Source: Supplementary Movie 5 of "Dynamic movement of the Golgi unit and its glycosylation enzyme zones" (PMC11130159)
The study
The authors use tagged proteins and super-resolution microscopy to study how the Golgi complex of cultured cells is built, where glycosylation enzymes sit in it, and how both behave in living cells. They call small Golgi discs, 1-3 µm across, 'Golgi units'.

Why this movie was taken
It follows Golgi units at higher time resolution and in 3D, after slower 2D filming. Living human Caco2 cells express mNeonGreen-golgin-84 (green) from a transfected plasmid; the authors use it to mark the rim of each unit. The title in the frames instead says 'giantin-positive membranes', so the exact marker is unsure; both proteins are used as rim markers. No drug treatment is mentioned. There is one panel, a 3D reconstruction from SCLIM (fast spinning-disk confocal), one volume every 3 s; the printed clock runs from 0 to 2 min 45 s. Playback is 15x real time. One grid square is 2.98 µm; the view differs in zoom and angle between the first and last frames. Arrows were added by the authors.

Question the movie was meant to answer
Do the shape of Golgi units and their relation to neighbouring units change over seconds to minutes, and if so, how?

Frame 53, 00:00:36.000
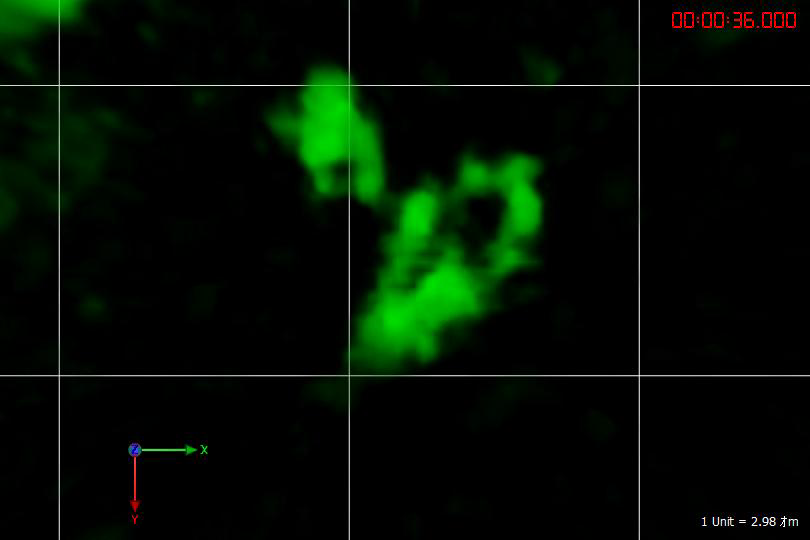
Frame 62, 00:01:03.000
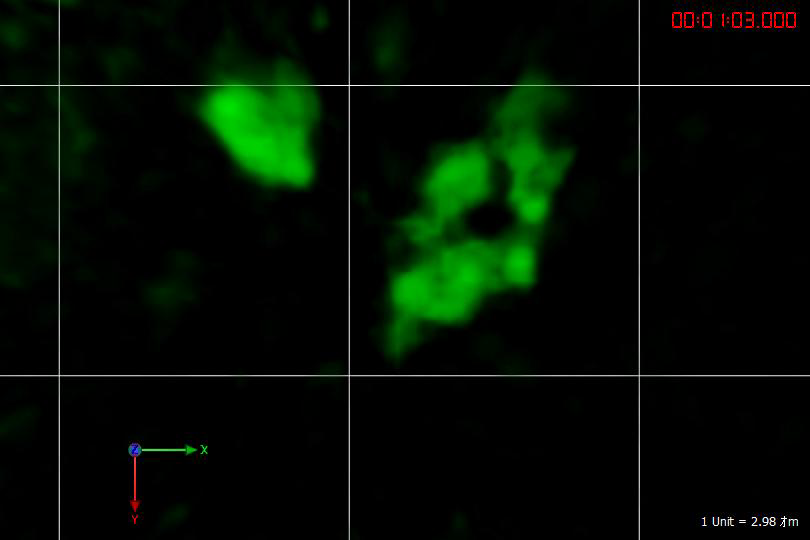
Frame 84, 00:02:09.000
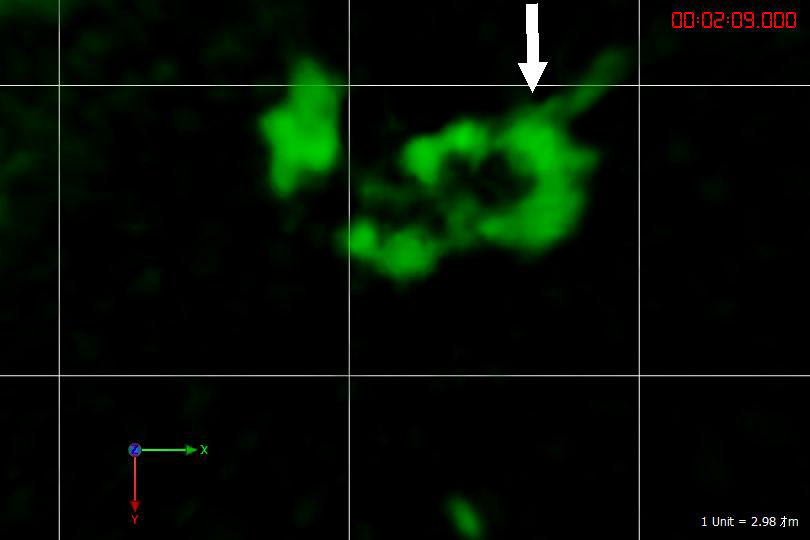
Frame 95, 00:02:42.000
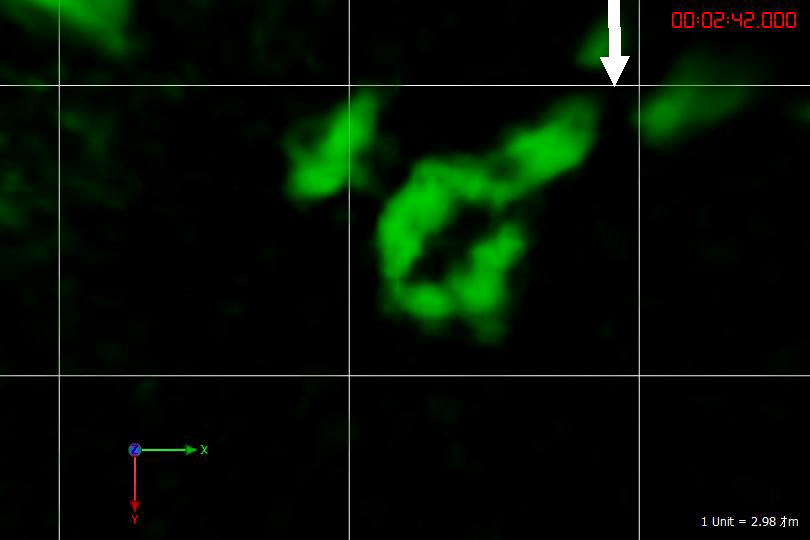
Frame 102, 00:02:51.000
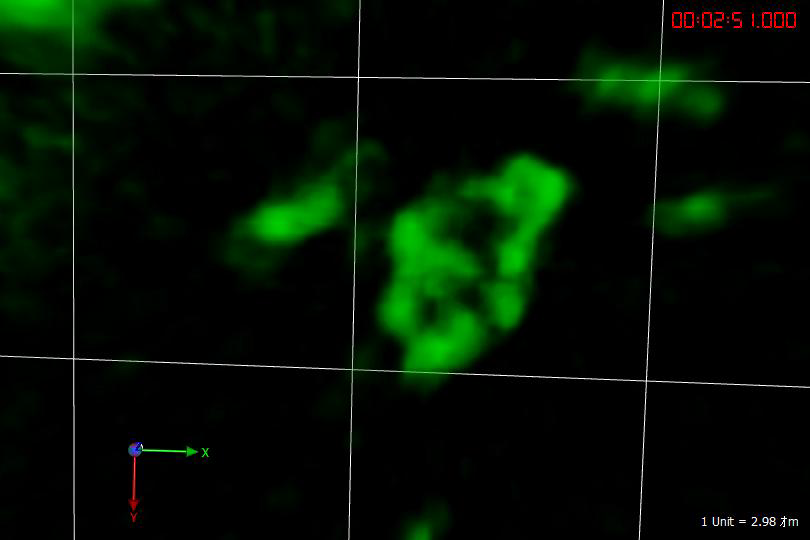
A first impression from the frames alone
One pole of the Golgi unit repeatedly emits membrane along nearly the same line. Seen: extensions, blobs or spots appear at the same outer end and point in nearly the same direction at about 42-54, 60-69, 78-99 and 123-129 s, before the large outgrowth of 135-159 s leaves the same way. Spots and haze recur along that line at 81, 99 and 114 s, and again in the replay at 84, 102 and 120 s. No comparable long process leaves the other end. Established: in other cells Golgi carriers leave at preferred sites and along microtubules. Inference: this rim may carry a persistent exit or pulling site, such as a docked microtubule or local motor patch, that survives the merging and reshaping of the unit. The early short processes may be failed attempts preceding the large separation. The background describes no fixed polarity of this kind.

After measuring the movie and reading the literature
One end of a Golgi unit exchanges membrane
In one filmed Golgi disc, membrane extensions and nearby spots appeared repeatedly at one end of its rim for about two minutes, but the movie cannot tell whether the membrane was leaving, arriving or only loosely attached.

Three needed tests are missing: microtubules and exit-site proteins were not labelled, rim angles were not scored in unselected units, and the nocodazole movie was not opened. So the cause is untested.

A Golgi unit is a disc about 2 µm across, outlined here by golgin-84. In the one unit followed, extensions and spots do favour one end. Nothing appears in the scorable sectors during 0-33 s. From 36 s the main sector is occupied in 28 of 46 volumes, and in 16 of 17 during 75-123 s. The free right and lower-right rim has 0 of 46; the opposite end at most 5 of 46, some from segmentation failure. Much of the left side is hidden by a neighbour. The direction turns from about 70° to about 40°, partly with the unit's axis.

'Emits' goes too far. A piece is already separate at 36-39 s and again at 45-48 s, before contact. At one threshold there are 5 changes from gap to contact and 6 from contact to gap. At 96-126 s a piece lies 2.4-2.7 µm from the centre in 11 of 11 volumes; at a lower threshold it is joined in 3 of them. It is continuous with the rim at 129 s, before the large outgrowth. Even the 159 s scission closes at the lower threshold. The display passed through filtering and deconvolution, and the tilted replay is the same data.

One unit in Movie 9 is similar in part: its farthest point lies at one pole in 18 of 19 printed volumes at 6-114 s, but in only 3 of 11 later. Tails and spots are visible there, yet the ring count is mixed and its highest sector lies toward a neighbour. The four other movies opened gave no usable test.

Two explanations stay close: a local exchange site on the rim (about 45%), or one satellite fragment or tubule that touches and parts (about 35%). A microtubule-linked hotspot is possible but untested. 'Failed attempts' is unsupported, since the paper describes the 54-72 s piece as cleaved and carried away.

Fig. 5c and its legend already show two departures of this unit; the passages I read do not link them by place. I did not see the Fig. 6a picture or Supplementary Figs 5-6. RAB6 carriers leaving HeLa Golgi at few stable sites is known (PMC5665954). What is left as new is small: one rim-marked unit where membrane near the pole may also rejoin. Tracking pieces in raw volumes, with microtubules and RAB6 marked, would decide it.

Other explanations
1. One satellite fragment or thin tubule touching, parting and staying nearby, so the bouts are one continuing association (about 35%). For: piece present before contact at 36-48 s; piece near the pole in 11 of 11 volumes at 96-126 s, joined at the lower threshold in 3; blobs coming and going in Movie 9. Against: pieces part at 57, 72 and 159 s, and the 159 s piece is large. This rival and the first explanation are close, and identity tracking in raw volumes would separate them.
2. Geometry: narrow ends of a stretched unit are favoured (about 12%). For: direction partly follows the turning long axis. Against: the opposite narrow end reaches at most 5 of 46.
3. Unrelated organelles passing or overlapping (about 6%). For: other small spots pass, including a second at 162-171 s. Against: continuity in both views and 16 of 17 volumes in one sector.
4. Rendering artefact (about 2%) for the bias itself: control sectors and first 33 s are empty. The filter, deconvolution and opacity display can still make or break thin bridges, so this remains a serious limit on 'scission' and 'rejoining'.

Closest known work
PMC5665954 (opened): nearest. RAB6 carriers leave HeLa Golgi at 6.4 ± 0.4 hotspots per Golgi (13 Golgi), at extremities, stable at a 10-min interval, with KIF20A and myosin II. Same: repeated membrane events at few sites at extremities. Differs: RAB6 marker, whole Golgi, outward vesicles. Left as new: one rim-marked unit about 2 µm across in 3D, with pieces present before contact and near the pole for 30 s.
PMC4530959 (opened in passages): attached dynamic Golgi tubules containing matrix proteins including giantin, accumulated by PKA inhibitors and dependent on microtubules. Differs: drugs, retrograde route, no repeated-pole measurement in the passages read.
PMC6605799, PMC6294550, PMC6732663, PMC11811055 (not opened, abstracts only): directed secretion, rim machinery, giantin and stack connections, cargo-specific Golgi exit sites; leads only.

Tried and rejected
First segmentation lost half the unit or merged the neighbour in many frames; not used. Second split the ring in some frames; used for spot angles only. Third gave the counts; some frames still fail. Gap test crashed once and was rerun. No chance value for bouts sharing a direction is given, since they may not be independent. Movie 9 automatic ring count is contaminated and does not by itself show one-pole bias. My first draft miscounted Movie 9 farthest-point volumes as 16 of 19 (it is 18 of 19), gave the held spot's range as 2.4-2.9 µm (it is 2.4-2.7), and omitted the low-threshold joins and the late Movie 9 volumes.

